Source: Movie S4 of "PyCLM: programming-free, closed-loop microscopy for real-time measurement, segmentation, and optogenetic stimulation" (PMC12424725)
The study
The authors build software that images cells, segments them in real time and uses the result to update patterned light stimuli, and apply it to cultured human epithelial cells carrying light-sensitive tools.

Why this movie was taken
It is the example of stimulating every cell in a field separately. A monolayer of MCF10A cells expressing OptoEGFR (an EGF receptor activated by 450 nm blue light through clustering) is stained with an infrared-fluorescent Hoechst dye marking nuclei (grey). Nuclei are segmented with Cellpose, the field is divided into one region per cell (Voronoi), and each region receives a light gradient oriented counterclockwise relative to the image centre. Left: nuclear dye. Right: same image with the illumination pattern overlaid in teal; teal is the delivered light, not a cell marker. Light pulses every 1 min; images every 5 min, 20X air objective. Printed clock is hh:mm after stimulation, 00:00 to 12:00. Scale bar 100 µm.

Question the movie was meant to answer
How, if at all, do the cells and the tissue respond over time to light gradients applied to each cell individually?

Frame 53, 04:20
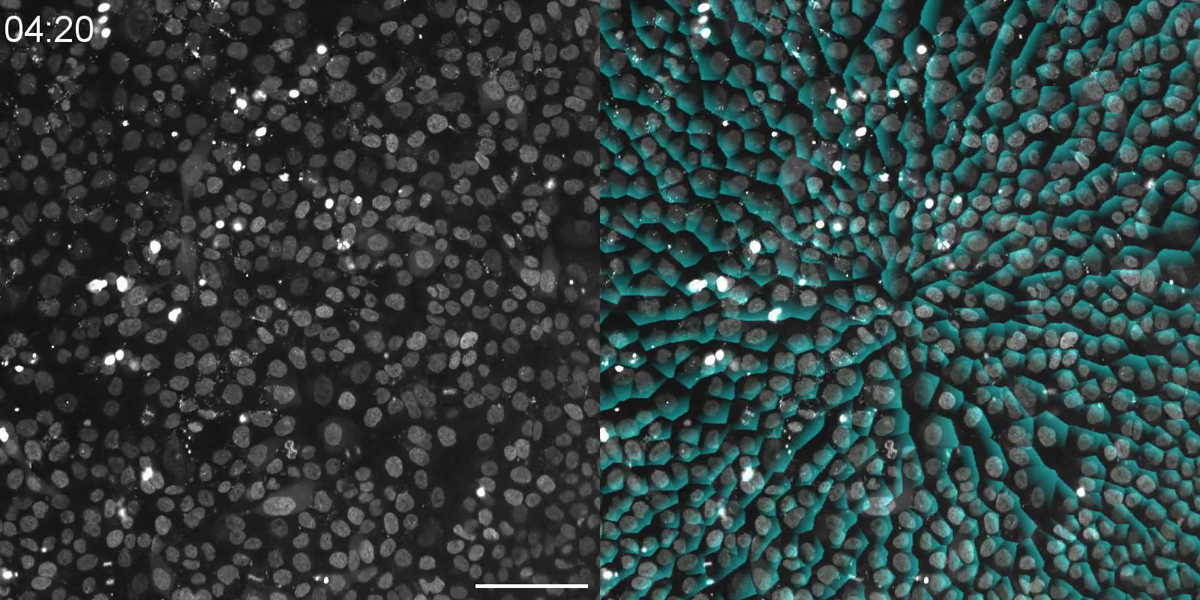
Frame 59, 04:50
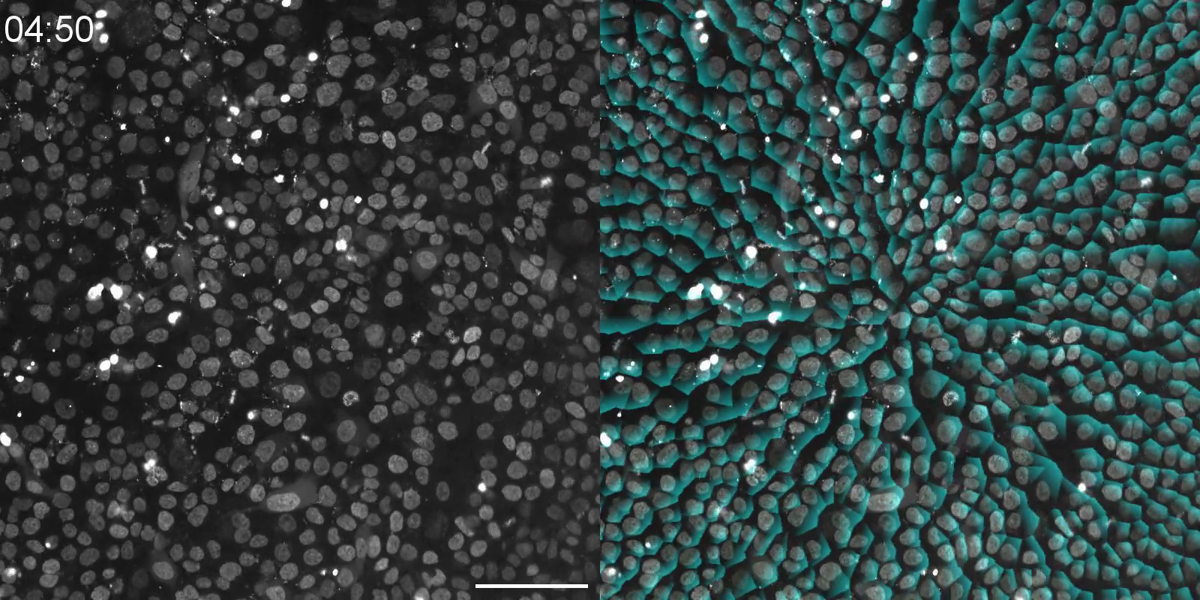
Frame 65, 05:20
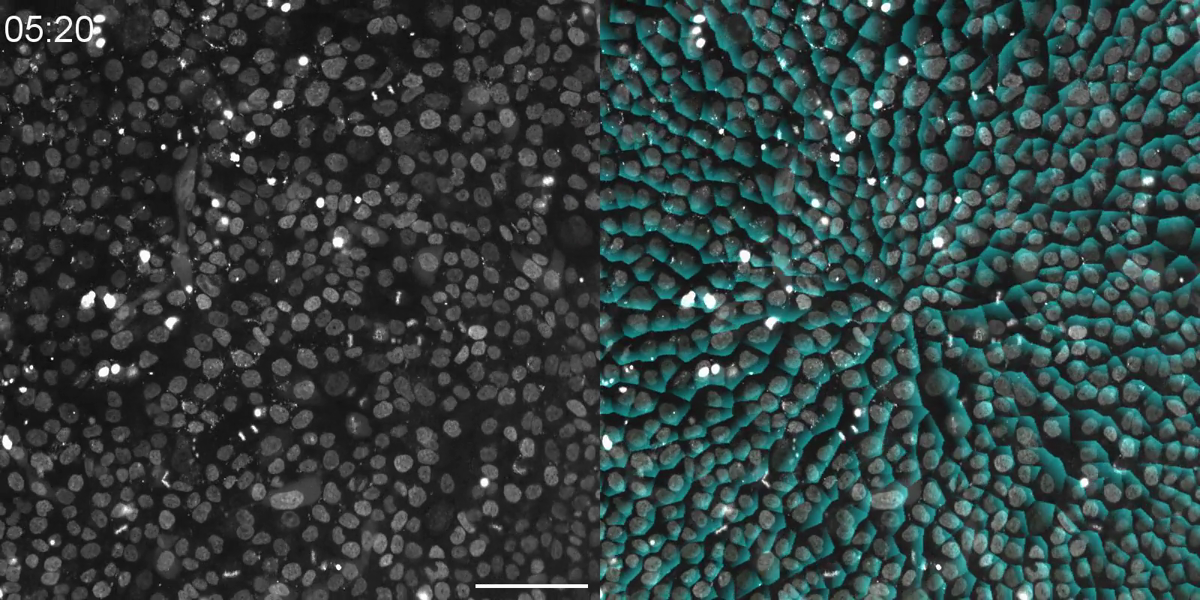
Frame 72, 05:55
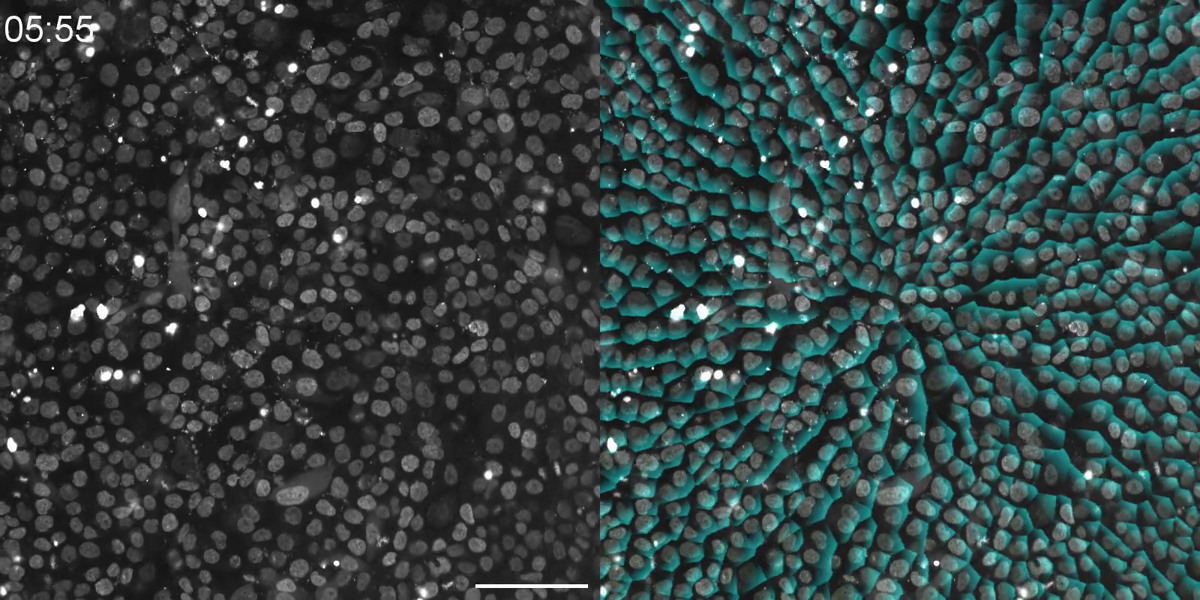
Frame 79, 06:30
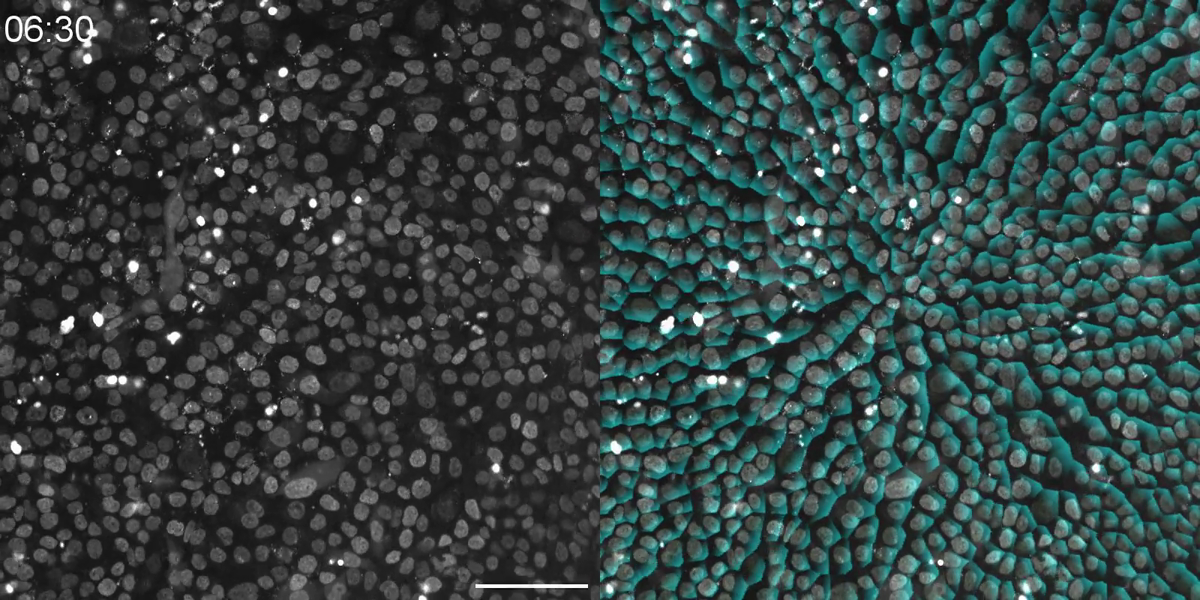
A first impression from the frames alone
A purely tangential cue is accompanied by an inward spiral. Seen (notes 8, 11): nuclei drift inward at about 3-4 µm/h while turning, so the inward part is a sizeable fraction of the roughly 7 µm/h turn. The cue has no intended radial component. Geometry predicts the opposite: a cell that persists along a tangent overshoots outward. Inference: lit cells may pull in unlit cells beyond the field, total light per cell may create a lit-versus-unlit boundary response like the inward motion reported in Movie S1, or circular rows of crawling cells under tension may contract like a ring.

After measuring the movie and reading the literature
Light-steered rotating cell sheet also creeps inward
When every cell in a sheet is lit on one side to make the sheet rotate, the sheet also drifts slowly towards the middle, which the authors themselves plotted across five tissues; in this one movie the drift is mostly a squeeze from top and bottom and its cause is not known.

In this movie each cell of an epithelial sheet is lit on its counterclockwise side, so the sheet should simply rotate. The first reader saw it also creep inward. That is real. In the frames named, 389 of 515 tracks move inward and 475 turn counterclockwise; the mean is 2.5 µm/h inward and 7.9 µm/h around. The reader's 3-4 µm/h holds only in the outer field. Image correlation, which recovers an artificial contraction correctly, agrees, and drift, focus and magnification do not explain it.

It is not a new finding. The authors plot radial velocity beside angular velocity for five tissues, against time and radius, and call it slight inward motion. They offer no cause in the passages read.

The cause cannot be settled here. The tests that would decide, namely darkness, uniform light, a clockwise cue and a view of unlit cells beyond the border, are not among the supplied movies. What can be said is that the light is not to blame in any simple way: within each reconstructed cell region it is displaced 3-5 µm tangentially and about 0.1 µm radially, and the dose hardly varies with radius. The settings file contains no radial term.

One seen detail goes beyond the averaged plots. In hours 4-6 this tissue shortens by 2.7% per hour from top to bottom and only 0.2% from left to right. 'Inward spiral' is a fair average but a poor picture of this tissue. A second detail is weaker than it first looked. Hourly profiles suggested inflow travelling in from top and bottom. With a bootstrap over tracks the delay is clear at the bottom edge only (1.6 h); the top is compatible with none, and left and right show none.

I still lean, at about 45%, to the reader's boundary idea, because a lit disc draws these cells inward (Fig. S1A) and the drift grows towards the edge. Against it stand three edges without clear edge-first timing, inward drift already in hour 0, no sideways inflow in the bar movies, and an image edge that I could not show to be the light edge. A well-wide flow could give the asymmetry. A model of rotating confined sheets also produces radial movements without any border cue, though no outward return is seen. Contracting rings should shorten both axes, which is not seen.

Overall: a sound observation, already published by its authors, with one modest extra detail from a single tissue and an untested cause.

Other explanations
1. Large-scale flow or density relaxation crossing this well, unrelated to the cue: about 25%. For: strong up-down asymmetry, one tissue, inward at hour 0, one clear edge of four. Against: same sign in the five-tissue mean, after a delay of about 3 h.
2. Slow radial modes that accompany collective rotation, as in the confined-sheet model PMC4686989: about 12%. For: inward speed rises, falls and vanishes within 12 h; larger tissues show more radial movement in that model. Against: the mode should reverse, and no outward phase beyond +0.2 µm/h is seen; the sheet here is not confined.
3. Hoop-like contraction of circulating rows: about 10%. For: needs no radial cue; speed rises with radius. Against: predicts similar shortening along both axes, which is not seen. Hoop tension was not measurable.
4. Inward bias of the pattern from Voronoi geometry or stale segmentation: about 5%. Light is displaced -0.15 to +0.12 µm radially against 3.3-4.8 µm tangentially; gradient angle is 0.4-1.7° outward. Regions are from my segmentation, not theirs.
5. Drift, focus or magnification: below 3%. Drift cannot make convergence, magnification change would be isotropic, and S3 is near zero with the same PIV.

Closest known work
PMC12424725 (opened): same experiment, same inward component, plotted over time and radius in five tissues. Its Fig. S1A is the nearest mechanism: a lit disc draws the same cells inward. What is left beyond it: the axis asymmetry, and edge-first timing at one edge, in one tissue.
PMC4686989 (opened at the relevant passages): model of coherently rotating confined sheets that also show radial movements, more prominent in larger tissues, citing similar experiments by Deforet et al. Differs: confined, no light cue, self-aligned polarity.
PMC9943890 (opened at the radial passages): freely expanding T84 colonies rotate with low radial velocity, about 2.4 µm/h at the boundary and tied to growth. Differs: no light cue, expansion.
The earlier OptoEGFR paper (ref. 18 of the source) was not found in searches, so it is unchecked.

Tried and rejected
Nucleus tracking of S1-S3 returned no output; replaced by PIV. Inward light bias: not found. Light dose varying with radius: teal per pixel is nearly flat, about 26-29. Light edge versus crop: inconclusive. A travelling front from both top and bottom, suggested by hourly profiles, did not hold up at the top with track bootstrap, and several half-edge lags could not be bounded or mix in rotation. Object count rises 498 to 807 (about 2-7 %/h in most hours), usually faster than inflow supplies, so inflow alone does not explain the density rise; divisions were not counted.

